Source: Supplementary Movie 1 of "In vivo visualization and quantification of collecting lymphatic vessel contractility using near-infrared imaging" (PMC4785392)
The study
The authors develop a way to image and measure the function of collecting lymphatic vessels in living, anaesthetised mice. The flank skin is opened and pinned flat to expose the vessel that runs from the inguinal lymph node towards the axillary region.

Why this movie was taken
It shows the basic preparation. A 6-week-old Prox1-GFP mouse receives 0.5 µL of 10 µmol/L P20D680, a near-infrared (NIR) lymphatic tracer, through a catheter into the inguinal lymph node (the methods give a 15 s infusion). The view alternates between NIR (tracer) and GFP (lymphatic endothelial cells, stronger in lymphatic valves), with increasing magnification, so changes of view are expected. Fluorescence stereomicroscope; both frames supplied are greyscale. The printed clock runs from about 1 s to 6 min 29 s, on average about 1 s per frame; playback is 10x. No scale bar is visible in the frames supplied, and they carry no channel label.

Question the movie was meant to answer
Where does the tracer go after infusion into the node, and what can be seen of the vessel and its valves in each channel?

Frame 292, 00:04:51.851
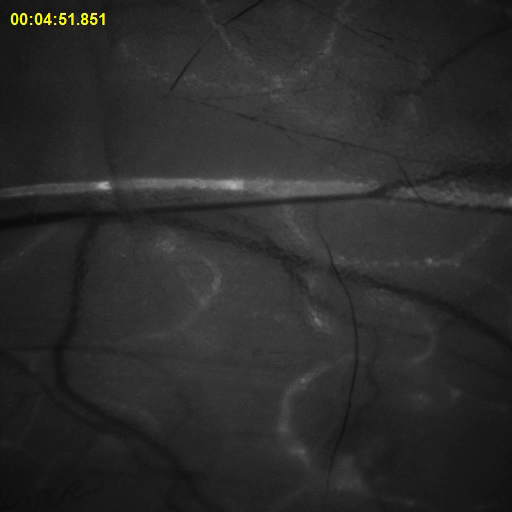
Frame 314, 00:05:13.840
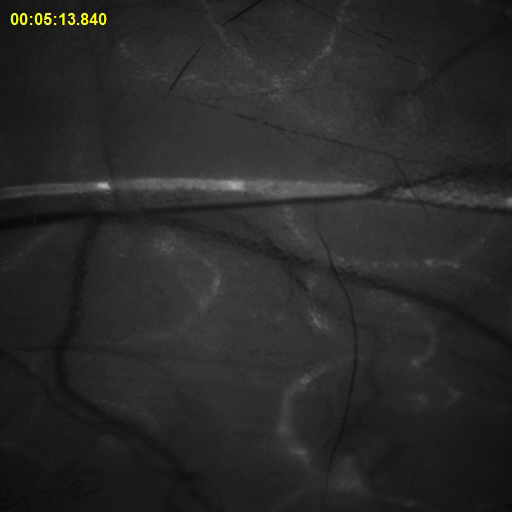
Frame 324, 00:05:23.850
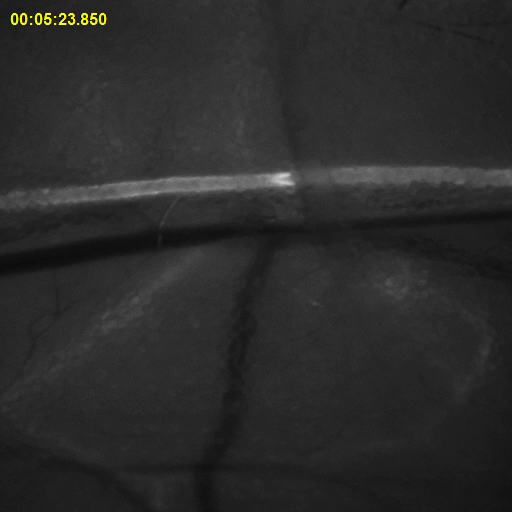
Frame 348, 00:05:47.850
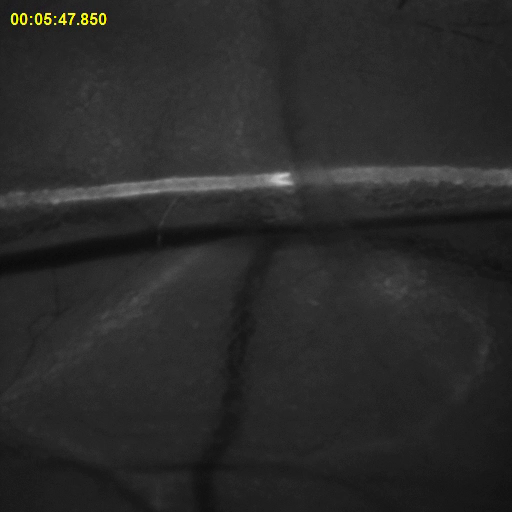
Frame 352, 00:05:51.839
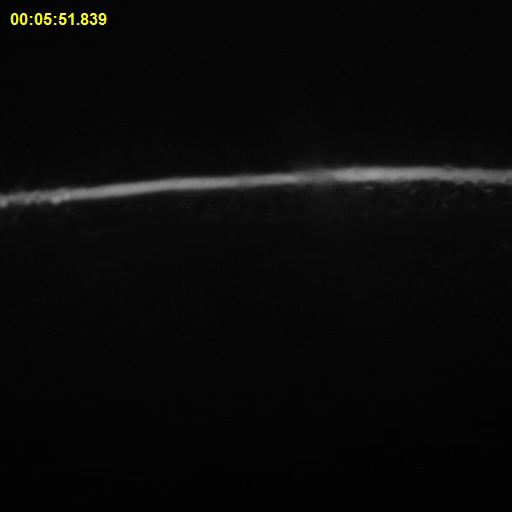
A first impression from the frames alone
The valve is open most of the time and shuts only briefly; its closure may last about as long as the lag between segments. Seen: a V with a dark gap is the usual state. The gap fills with a bright bar at 5:33, 5:42-5:43 and 5:47, as the axillary segment starts to narrow and the node-side segment is near full, and the V is back about a second later. Known: leaflets follow the pressure difference across them. Inference: reopening so soon suggests that upstream contraction, arriving about 1 s later, cancels the adverse gradient. The inter-segment lag would then set closure time, so wall timing and leaflet timing form one mechanism.

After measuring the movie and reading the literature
Lymph valve shuts briefly; lag does not set duration
A valve in a mouse lymph vessel stands open most of the time and shuts for part of most strokes, but in two faster recordings from the same paper all 13 measured closures lasted 2 to 4 seconds, longer than the delay between the neighbouring segments, so that delay alone does not set how long the valve stays shut.

The proposed mechanism could not be tested as it should be: nobody varied the lag, and neither pressure nor flow direction was recorded. What can be asked is whether closure is about as long as the lag. It is not, in 13 of 13 closures measured at adequate speed.

In the main movie, two bright leaflets form a V pointing from the inguinal node towards the axilla. The first reader saw correctly: the arms are separate in 21 of 25 frames and merge into a bar in four (333, 342, 343, 347). The most defocused frames still show the V, so blur is not the cause. The bar appears as the axillary side narrows with the node side near full. But the movie samples once a second, two of five strokes show no closed frame, and the lag is 0.45 s, not 1 s. 'Open a second later' is simply the next sample.

Movie 3, at 4.9 frames/s, resolves two leaflets swinging in and meeting along their length. The valve closes in seven of eight strokes, for 2.6-4.2 s. Contraction begins on both sides within a quarter of a second (up to 1.0 s by steepest slope), and in all seven the node side goes first, the reverse of the proposal. Movie 2 after infusion closes in six of eight strokes for 2-3 s with an onset lag of 0.2-0.5 s. Neither shows a significant correlation, though with seven and six strokes that alone is weak. Before infusion the Movie 2 valve never closes, a useful control.

The timing of closing is not uniform. In Movie 3, seven of seven closures begin during filling, before peak diameter. In Movie 2 none of six does. After closing in Movie 3 the node side nearly stops widening while the axillary side goes on; in the one unclosed stroke the node side keeps widening. Backward filling through the open valve would fit, but so would strong inflow from the node holding the valve open, and Movie 2 shows a plateau before closure. I leave this as an untested idea from one recording.

The plain reading is a normally open valve held shut while downstream pressure exceeds upstream pressure. This is inference. The source paper describes opening and closing qualitatively and shows the states in Fig. 1d; Figs 2 and 3 plot only diameter, frequency and amplitude. Open bias, backflow and closure by outlet-first contraction are already stated or modelled (PMC6650476). The observation is confirmed and ordinary; the mechanism is not supported.

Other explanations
A. Lag sets closure time (the reader's idea): about 5%. For: in the main movie a duty-cycle estimate of about 0.75 s and a 0.45 s lag are of the same order. Against: 13 of 13 closures in Movies 2 and 3; reversed sign in 7 of 7. A decisive test (vary the lag by pacing or pressure, at 30 frames/s) cannot be run on these files.
B. Tilt, overlap or focus making a false bar: about 5%. Against: sharpness unchanged; defocused frames keep the V; apposition resolved in Movie 3. A small residual leak is not excluded.
C. Closure driven only by the downstream contraction: about 10% as a general rule. For: main movie closed frames (4 of 4) are in axillary narrowing, and Movie 2 closures (6 of 6) start after the axillary peak. Against: Movie 3, 7 of 7 start before it.
D. 1 Hz sampling hides real durations: true for the main movie, but duty cycles of 16, 19 and 27% all make open the usual state.

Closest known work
Nearest: PMC6650476 (opened), a model paper that states lymphatic valves are biased open, allow significant backflow as the downstream lymphangion contracts, and in which outlet-first contraction gives brief backflow that closes the valve. Same: open rest state and the downstream-first idea. Left as new: only the in vivo closure durations beside two-sided diameters, and the early closing in one recording.
PMC4785392 (opened, source): the same valve cycle, qualitative.
PMC5608746 (opened): ex vivo and model; valve state follows pressure difference, intermediate valves may stay open all cycle. Differs: imposed pressures.
PMC10692214 (opened): cites that delay and opening duration of secondary valves depend strongly on the activation function; nearest to a timing link, but a model.
PMC12148206 (opened): contraction waves in isolated rat vessels run either way depending on pressures, a possible reason for opposite lag signs here.
PMC10915029: abstract only.

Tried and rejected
Focus, brightness and repeated frames as causes of the bar. The lower-zoom GFP stretch, frames 292-314: valve too small to score. Movies 10 and 11 as controls: valve at the edge in a nearly still vessel, or none at the sampled position. Lag definitions in Movie 3: 10, 25, 50% fall, steepest slope, cross-correlation (diameter -0.61 s, derivative -0.20 s); the sign stays node-first in 7 of 7 closed strokes, but the unclosed stroke 1 has axillary first by 0.26 s at 10% fall. A targeted search for the rat mesentery valve-gating paper did not return it. Correction to my first version: I had swapped the labels of Movies 10 and 11, and I had given closing times relative to 10% narrowing (1.8-3.1 s) rather than to peak diameter (1.3-2.8 s).

